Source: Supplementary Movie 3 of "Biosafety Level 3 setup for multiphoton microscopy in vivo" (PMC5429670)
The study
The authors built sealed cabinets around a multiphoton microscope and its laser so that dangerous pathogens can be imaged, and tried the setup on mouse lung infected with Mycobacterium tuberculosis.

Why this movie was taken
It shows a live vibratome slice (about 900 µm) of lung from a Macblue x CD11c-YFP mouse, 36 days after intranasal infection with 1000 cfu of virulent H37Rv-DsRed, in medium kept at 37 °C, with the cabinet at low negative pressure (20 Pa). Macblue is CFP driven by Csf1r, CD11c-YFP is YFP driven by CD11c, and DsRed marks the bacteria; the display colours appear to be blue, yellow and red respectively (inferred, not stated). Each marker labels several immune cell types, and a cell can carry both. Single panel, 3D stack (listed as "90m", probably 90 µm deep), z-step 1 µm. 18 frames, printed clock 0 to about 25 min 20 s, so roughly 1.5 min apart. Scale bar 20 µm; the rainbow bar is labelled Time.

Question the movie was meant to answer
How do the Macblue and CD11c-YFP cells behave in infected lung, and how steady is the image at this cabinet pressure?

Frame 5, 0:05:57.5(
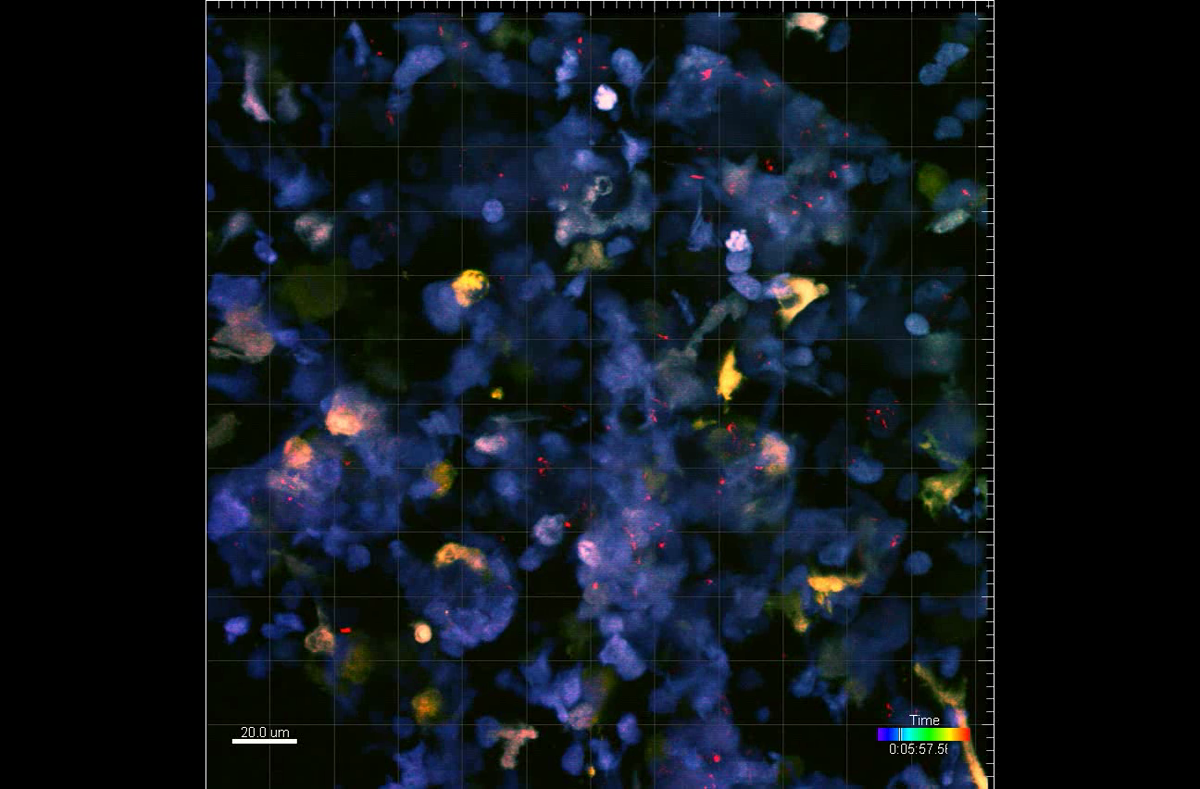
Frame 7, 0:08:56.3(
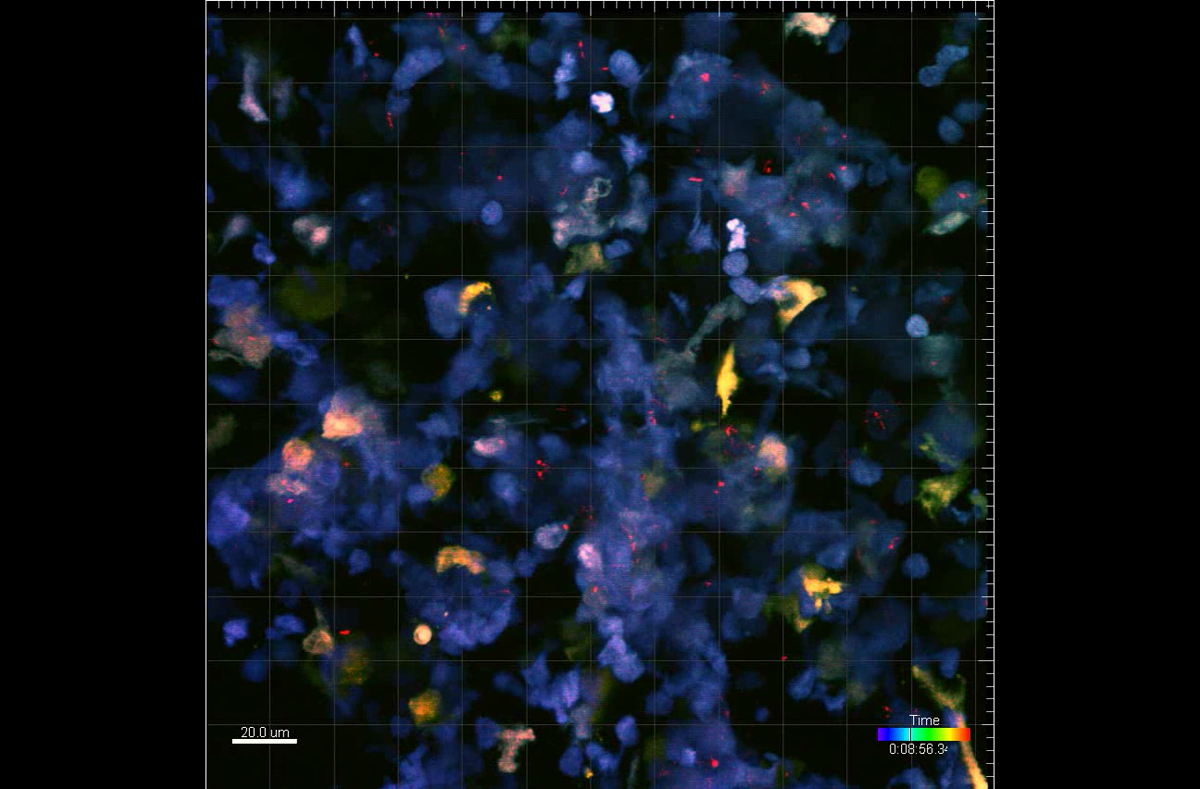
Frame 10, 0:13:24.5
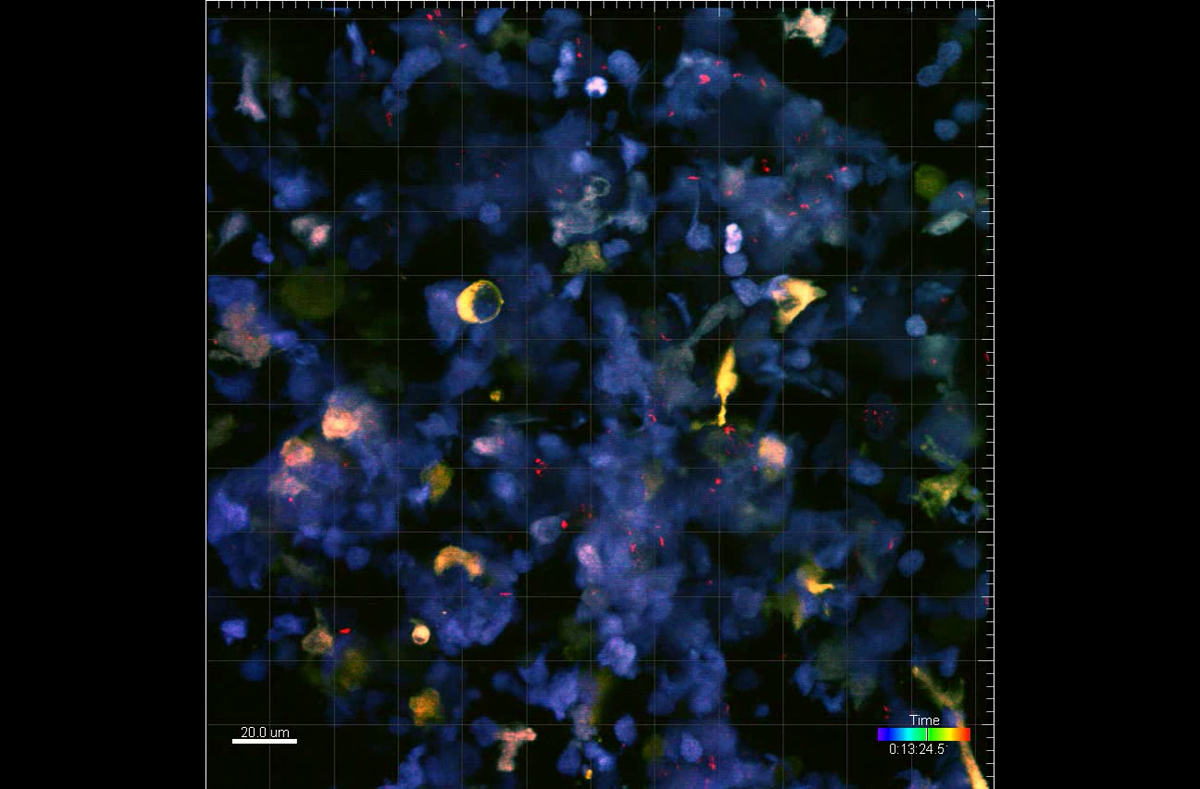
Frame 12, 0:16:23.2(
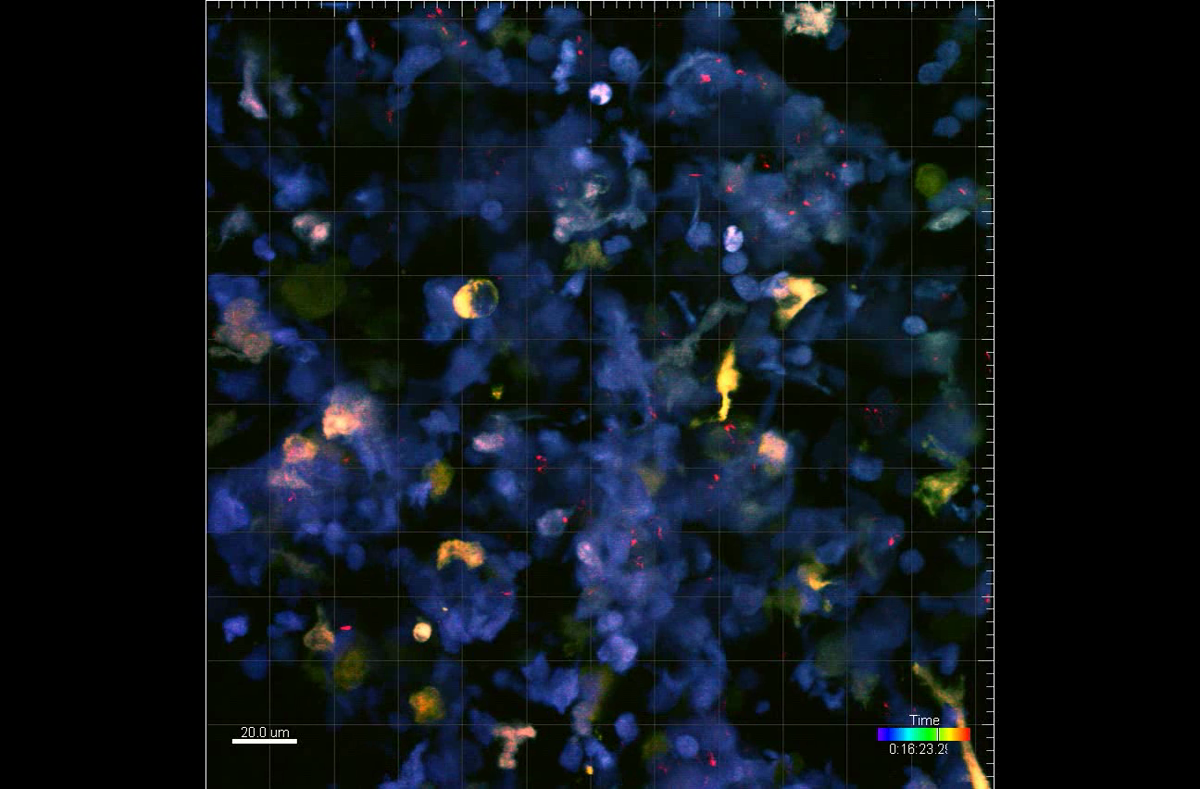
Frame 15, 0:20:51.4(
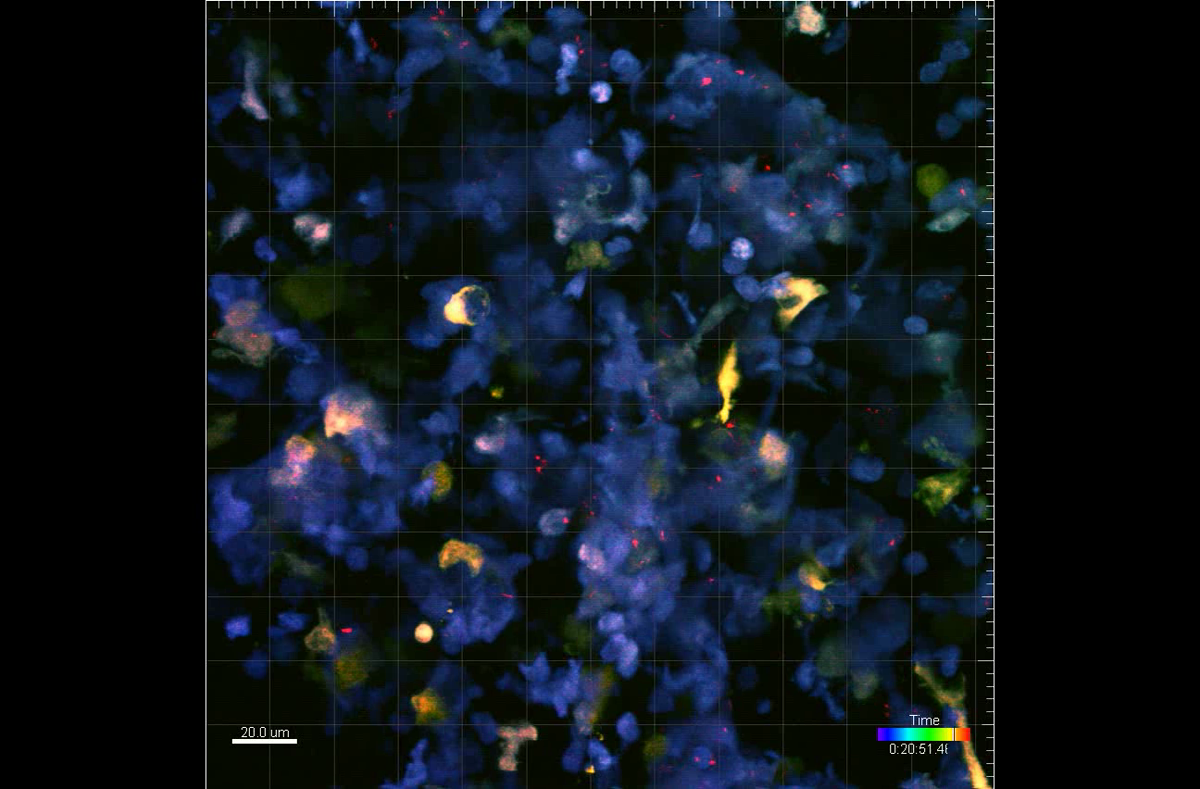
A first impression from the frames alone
A YFP cell goes from solid to signet-ring shape within minutes and keeps a closed spherical chamber while it moves. Seen: a compact YFP cell enlarges (frame 5) and a YFP-poor space opens (frame 6). The cytoplasm becomes a crescent (frames 7-8), and a thin rim completes a ring of about 14 µm by frames 9-10. The ring lasts to frame 18 with the cytoplasm as a cap on one side. Known: a cytosolic reporter would fill an ordinary bleb and leak from a ruptured cell, so a YFP-poor interior with a retained bright rim argues against both. Inference: it could be a giant vacuole (fused macropinosomes or another fluid-filled compartment), a closed phagocytic cup around a YFP-negative body, or an early methuosis-like or oncotic state. Growth followed by a stable size suggests a regulated process or a fixed cargo size. Only one cell does this, so slice stress is not excluded.

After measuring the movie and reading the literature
One lung immune cell appears as hollow ring
In a slice of tuberculosis-infected mouse lung, one yellow immune cell changes in about six minutes from a solid-looking blob to a cap and thin rim around a dark ball-shaped space, but the cell is also moving in and out of clear view, so how much of the change is real growth is not settled.

One CD11c-YFP cell, in one of four movies, takes on a signet-ring look. The decisive tests, single z-planes and dyes for membrane integrity and fluid uptake, cannot be run on these projections, so the chamber's closure and growth remain unproven.

What is seen: a ragged blob, a dark notch in frame 6, a crescent in frames 7-8, and from frame 9 a thin rim joined to a bright cap. Cap plus ring is about 14-15 um; the rim circle is 11-12 um. Rim green is two to four times the outside level, while the space is only slightly brighter than that place was before the cell came. Field drift and repeated frames do not explain it.

Two parts of the first account fail or weaken. The ring is not steadily closed: its far side breaks up in frame 14 and returns. Rim brightness follows the cell's own sideways position (r = 0.87, n = 10; changes r = 0.77, n = 9) and not field drift. And the 'opening' coincides with a local disturbance: the cell's yellow signal rises 4.3-fold over frames 1-10 but drops to 0.40 of its frame-10 level at frame 7. Six comparison cells show neither change. Such a brief loss is not reporter turnover; the cell must have been partly out of view or blurred. A hollow cell rolling or rising into the imaged volume could give much of the sequence, although the notch does widen in order.

What is inferred: a rim and cap that keep their YFP for over 13 min fit a giant vacuole in an intact cell better than a plain bleb or lysed cell. A necrotic blister and an engulfed unlabelled object remain. Blue inside rises slightly (73 to 82), too little for a bright Macblue cell but not proof of an empty space. Slice stress is plausible: the medium was not oxygenated and two Macblue cells round up. Yet most YFP cells stay unvacuolated, so the cause is untested. No bacterium-like object was seen inside.

No similar cell was found in the three other movies, by eye; the automatic search was weak. One cell says nothing about infection.

The paper does not describe it: text passages, Fig. 3 and the supplement page for this movie were checked. The nearest opened report is the 10-15 um single vacuole in macrophages after Cryptococcus release; a similar form in detached epithelial cells takes hours. What is left as new is a candidate case in a lung slice, with an uncertain time course.

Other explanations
1. Oncotic or necrotic blister beside a shrunken cell body, about 20%. For: spherical, clear. Against: cap and rim keep YFP from frame 9 to 18 (over 13 min); total rises to 1.18 of frame 10 (partly saturated). Needs an integrity dye. 
2. An already hollow cell rolling or rising into view, as the whole cause of the change, about 15%; a likely contributor in any case. For: 4.3-fold local signal rise, frame-7 dip, 8 um shift, r = 0.87 with position. Against: the notch widens in order over frames 6-9. This concerns the time course, and the space could still be a vacuole. 
3. Closed or open phagocytic cup around a YFP-negative object, about 12%. For: crescent then ring. Against: blue there is about 73 before and 82 after; the small rise goes in favour of some content but video colour compression or bleed-through could give it. A bright Macblue cell inside is unlikely; an unlabelled cell or agarose is possible. 
4. Two overlapping cells, about 3%. Against: cap and rim move together in frames 9-18. 
5. An infection-driven or regulated methuosis-like programme: untested, no support from one cell.

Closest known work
Nearest: PMC1988836 (opened, passages): macrophage-like cells form a single massive vacuole up to 10-15 um after expelling many Cryptococcus. Same: size, single vacuole. Differs: culture, pathogen, trigger. What is left as new is only a candidate case in a CD11c-YFP cell in an infected lung slice, with uncertain time course. 
PMC11542918 (opened, passages): detached mammary epithelial cells form a giant unilocular vacuole; same signet look; differs in cell type, actin-drug dependence and hours-long time scale; other cell types tested there did not show it, which speaks against a direct match. 
PMC3458805 (opened, passages): two-photon lung slices from CD11c-EYFP mice; round immobile cells are treated as dead; no vacuole in the passages. 
PMC5350509 (opened, search words gave no match): necrotic macrophages with M. tuberculosis, from title and abstract only. 
Not opened, abstracts only: PMC9944300, PMC11599563, PMC11171791, PMC8261248.

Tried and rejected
Circle fits for frames 1-8 (hit size limit). Hull and lumen segmentation (merged with the Macblue neighbour; areas unused). Block correlation for z-drift (inconclusive, no positive control). Ring detector (legend contamination; masked version in a check still gives false hits). The field-top cell as a comparator (cut by the edge). A faint ring near (598,185), fading after frame 14, and a small YFP cell near (420,635) with a brief dark slit were not counted as repeats.

